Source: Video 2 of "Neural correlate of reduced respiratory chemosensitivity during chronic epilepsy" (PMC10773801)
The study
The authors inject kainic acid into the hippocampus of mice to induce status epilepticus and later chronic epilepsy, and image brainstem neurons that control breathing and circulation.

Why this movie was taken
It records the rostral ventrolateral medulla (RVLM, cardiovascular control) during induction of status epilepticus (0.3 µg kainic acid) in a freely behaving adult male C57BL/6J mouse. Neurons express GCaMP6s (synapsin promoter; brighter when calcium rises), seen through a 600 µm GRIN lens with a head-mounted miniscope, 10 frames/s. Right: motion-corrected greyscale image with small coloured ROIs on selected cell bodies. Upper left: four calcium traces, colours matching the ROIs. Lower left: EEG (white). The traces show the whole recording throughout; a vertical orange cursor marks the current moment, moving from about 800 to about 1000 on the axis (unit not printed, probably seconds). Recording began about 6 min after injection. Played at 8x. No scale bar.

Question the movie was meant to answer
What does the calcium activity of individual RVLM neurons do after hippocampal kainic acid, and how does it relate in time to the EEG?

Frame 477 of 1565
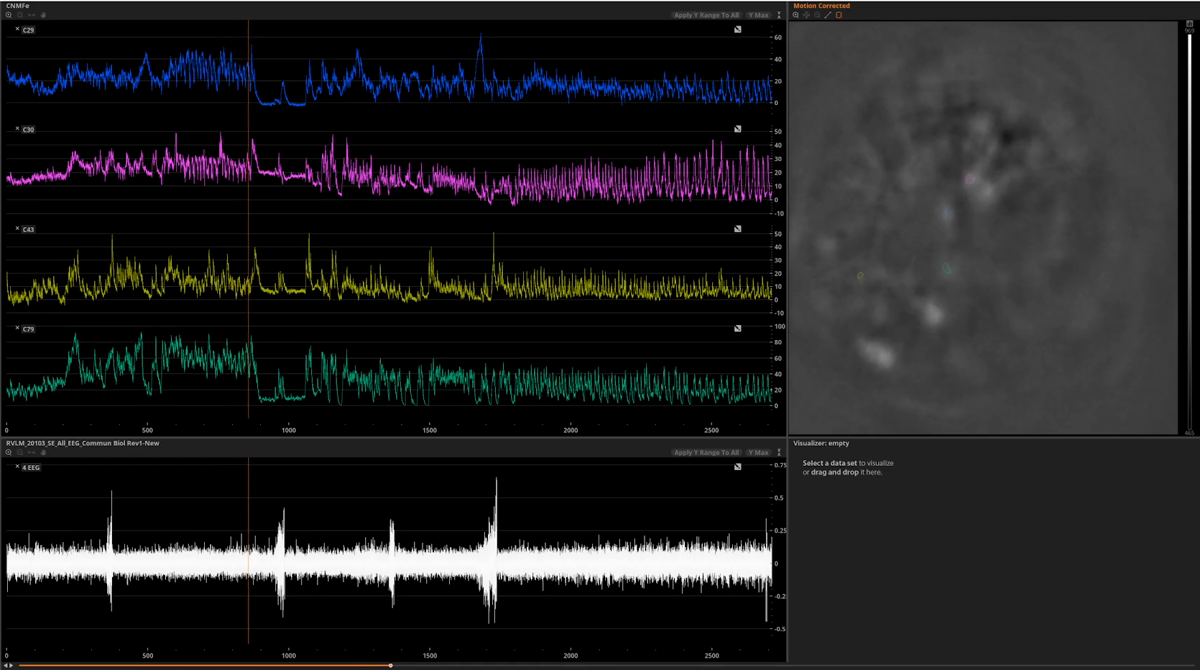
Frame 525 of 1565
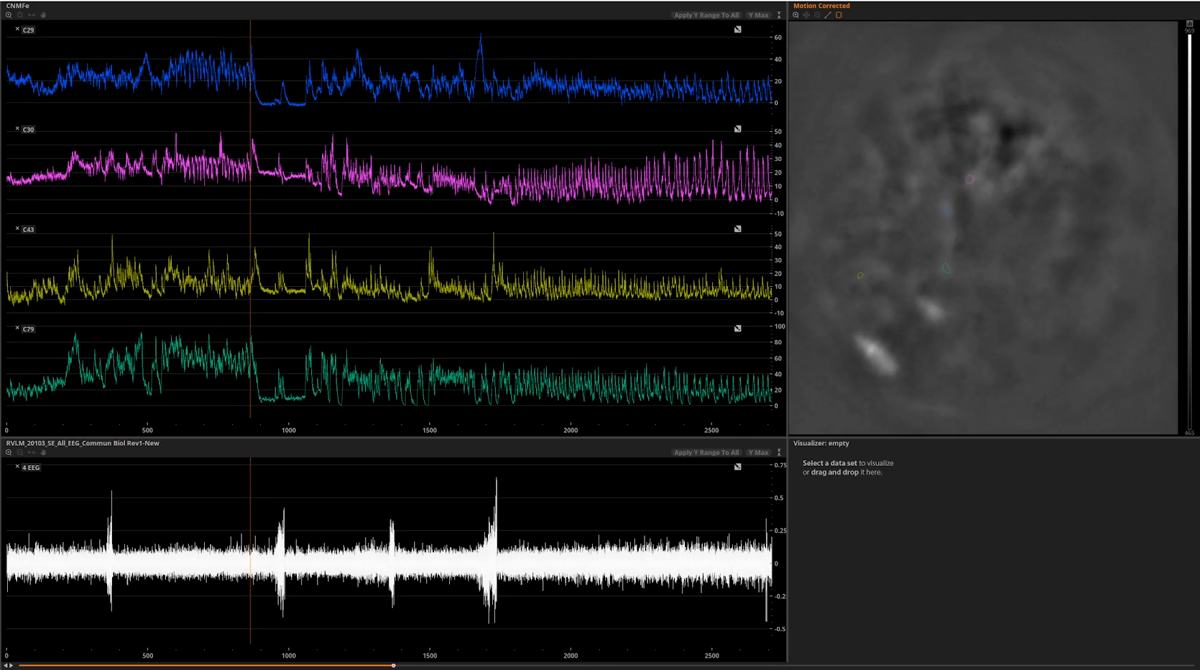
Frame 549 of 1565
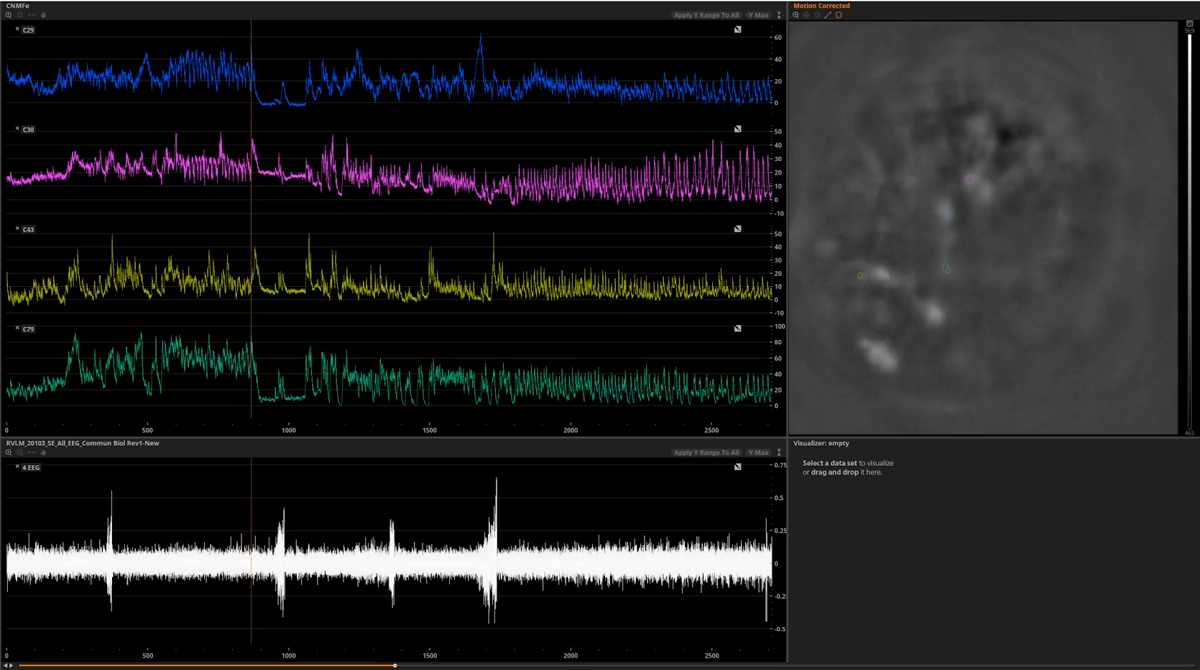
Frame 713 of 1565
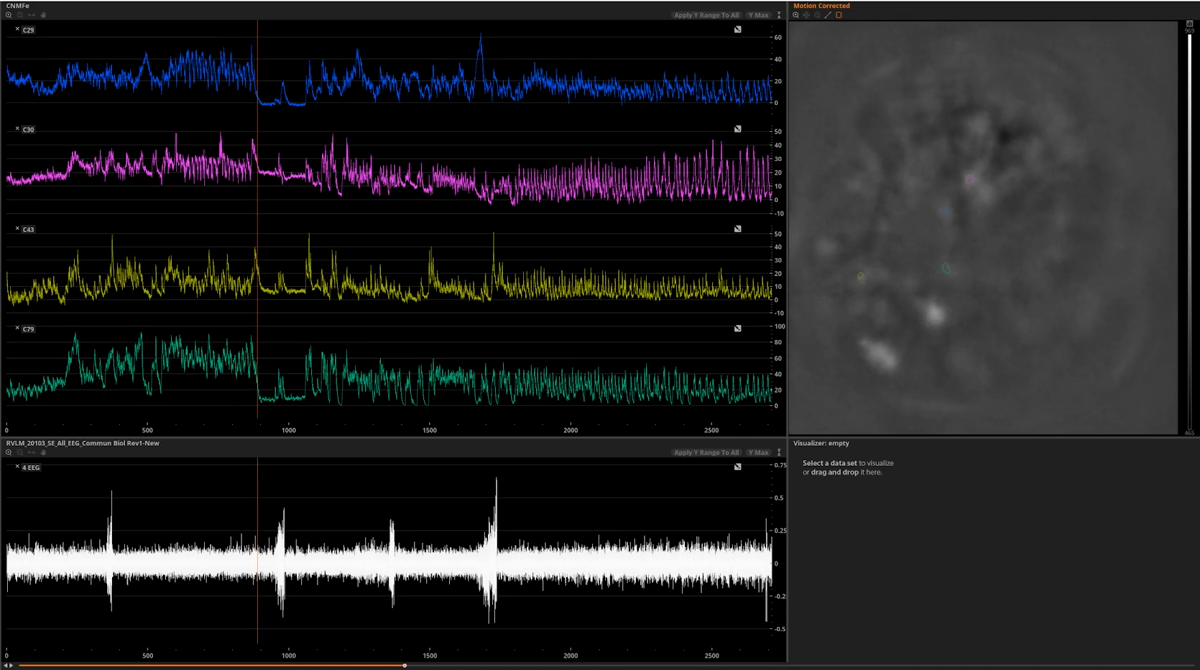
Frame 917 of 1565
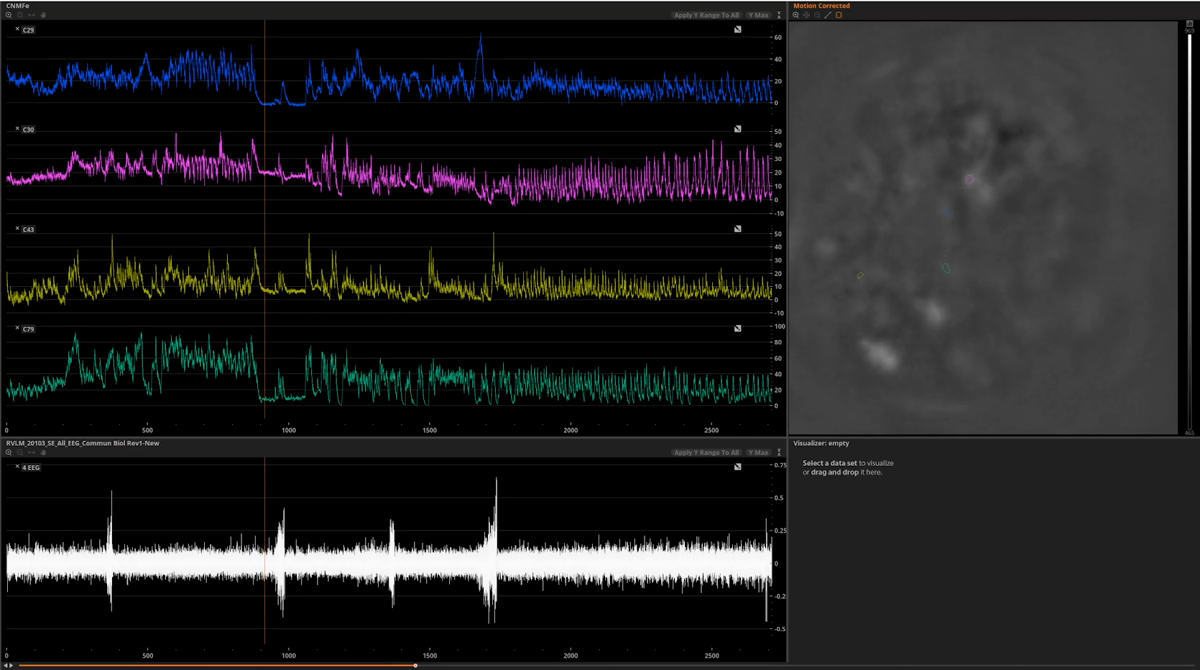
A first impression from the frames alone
Neurons peak in turn over about 20 s and then go silent, as a slowly propagating event might do. Seen: C29 peaks near 866, C30 and the cell beside C43 near 870, C43 near 880 and the elongated neuron's neighbour near 884. Each then declines, and most large tissue displacement has stopped. Transient excitation followed by silence, passing from cell to cell over tens of seconds, resembles a spreading depolarization, which in other work can occur without a consistent EEG sign. The spatial order is not a simple straight front, since C30 lies far from the cell beside C43, so serial network recruitment is an equal alternative.

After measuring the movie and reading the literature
Brainstem neurons burst at scattered times, then pause
In one event in one mouse developing seizures, a few neurons in a blood-pressure centre of the brainstem fired a last burst at different times over about 16 seconds before the displayed cells fell nearly silent for about three minutes; no travelling front was detected, and the paper's own figure already plots the event.

What cannot be settled here comes first. No DC potential, breathing, blood flow or behaviour signal accompanies the movie, so the cause of the silence is untested. There is one event in one mouse.

The timing reported by the first reader is right. C29 peaks at 867 s, C30 and the cell beside C43 at 872 s, C43 at 879 s, and the bright neighbour of the elongated cell at 882 s. The authors' extracted traces agree for the three cells that have one. The image refreshes every 1.6 s, so the stagger is about ten refreshes long. Four of four displayed traces are then flat from about 900 s, become briefly active at 950-985 s, and restart together near 1063 s. Residual image motion falls three- to fourfold.

The spreading reading is not supported. Only 13 of 30 spots exceed their earlier maximum, and their peak times are not detectably related to position (rho -0.01; plane p 0.19). A planted planar front was recovered in at least 88% of runs, a radial one in 72-87% unless timing jitter reached 4 s, when fewer than half were found. Two neighbours 21 px apart differ by nearly 8 s, while two cells six times further apart peak together. Peak times at the next event are unrelated (rho 0.01, 11 spots). The field mean does not rise, although the spatial filter could hide diffuse glow. Kainate waves in hippocampus crossed the field and tripled its brightness.

Some results go the other way. The five named cells alone fit a plane with R2 0.62, a test too weak to decide; the bright neighbour is last in both events; and a large displacement directly precedes the C29 peak. I therefore favour unordered last bursts followed by a shared state change at about 0.6, with spreading depolarization at 0.08.

Staggered peaks recur in four of four movie 3 traces, apparently the same mouse, during an EEG seizure. A pause recurs in two of four movie 1 traces, in RTN of another mouse.

Figure 2B of the paper plots this stretch, including the stagger and the silence. Its EEG goes quiet with the neurons, whereas the movie's EEG does not; the difference is unexplained in the passages read, so the lack of an EEG sign cannot be claimed. The text read does not describe the pause or the order. Supplementary Figure 4 could not be opened.

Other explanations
1. Spreading depolarization, about 0.08. For: burst then silence; 16 s across a 600 um lens is a plausible speed; a kainate calcium wave without a consistent EEG sign is known in CA1 (PMC4770289). Against: no planar front, 17 of 30 spots do not exceed their earlier maximum, no global rise, and bursts again within 80-100 s. Caveat: the spatial filter in Methods may hide diffuse glow, so absence of global rise is weak. The decisive test, DC or potassium, cannot be run.
2. Fixed serial recruitment, about 0.15. For: staggered peaks in two recordings; C30 precedes C43 and the bright neighbour is last in both events. Against: C29 moves from first (867 s) to 978 s, after C30 (964) and C43 (971); rank correlation 0.01, n 11. Event 2 has more motion and beside-C43 barely responds, so this comparison is limited.
3. Motion or focus artefact making the peaks, about 0.1. For: a large displacement just before C29, whose maximum lasts only one or two refreshes. Against: four of the five named cells peak later, when shift SD is about 0.05 px; CNMF-E traces agree for the three that have one.
4. Remote inhibition, loss of seizure drive, or behavioural arrest as cause of the pause: all compatible with the favoured reading and not separated. The pause starts about 70 s before the movie's EEG burst, so it is not the aftermath of that burst.

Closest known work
Nearest as a mechanism: PMC4770289 (opened), miniscope imaging of CA1 after systemic kainate: flashes then a whole-field wave at about 1 cm/min, 218% global rise, first wave 19.9 min after kainate, no consistent EEG phenotype. Same: drug, method, latency (about 21 min here, inference). Differs: no front or global rise detected here; medulla.
Nearest as data: PMC10773801 (source, opened), which plots this event in Figure 2B.
PMC9035526 (opened): brainstem spreading depolarization with respiratory arrest in Cacna1a S218L mice; not seen subcortically in wild type. Differs in genotype, outcome, method.
PMC7846732 (opened): contiguous slow seizure wavefront in cortex under 4-AP. Differs: contiguous front.
PMC9643001 (opened): same imaging method in medulla; neurons silenced by hypercapnia or tied to sniffing; movement artefacts discussed.
Left as new: only a description, not a mechanism, of the medullary pause and of the unordered last bursts.

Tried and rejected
Planar or radial front: tested with a planted positive control; clean fronts excluded with fair power, noisy radial ones not. My first 30-spot test was contaminated by 12 spots whose maximum is the window edge, so I rely on the 13 rising spots. The five-cell test is underpowered and its R2 of 0.62 goes against my reading. I withdraw my earlier statement that the order reverses and C29 comes last in the next event: C29 is late, but the bright neighbour is last in both. Pixel and trace estimates for C43 in event 2 differ (970.6 versus 964 s). Global brightening: none, but the filter weakens this. Repeated frames limit timing to 1.6 s. Saturation: none. Searches found no report of this RVLM sequence apart from the source; short result lists, so weak evidence.

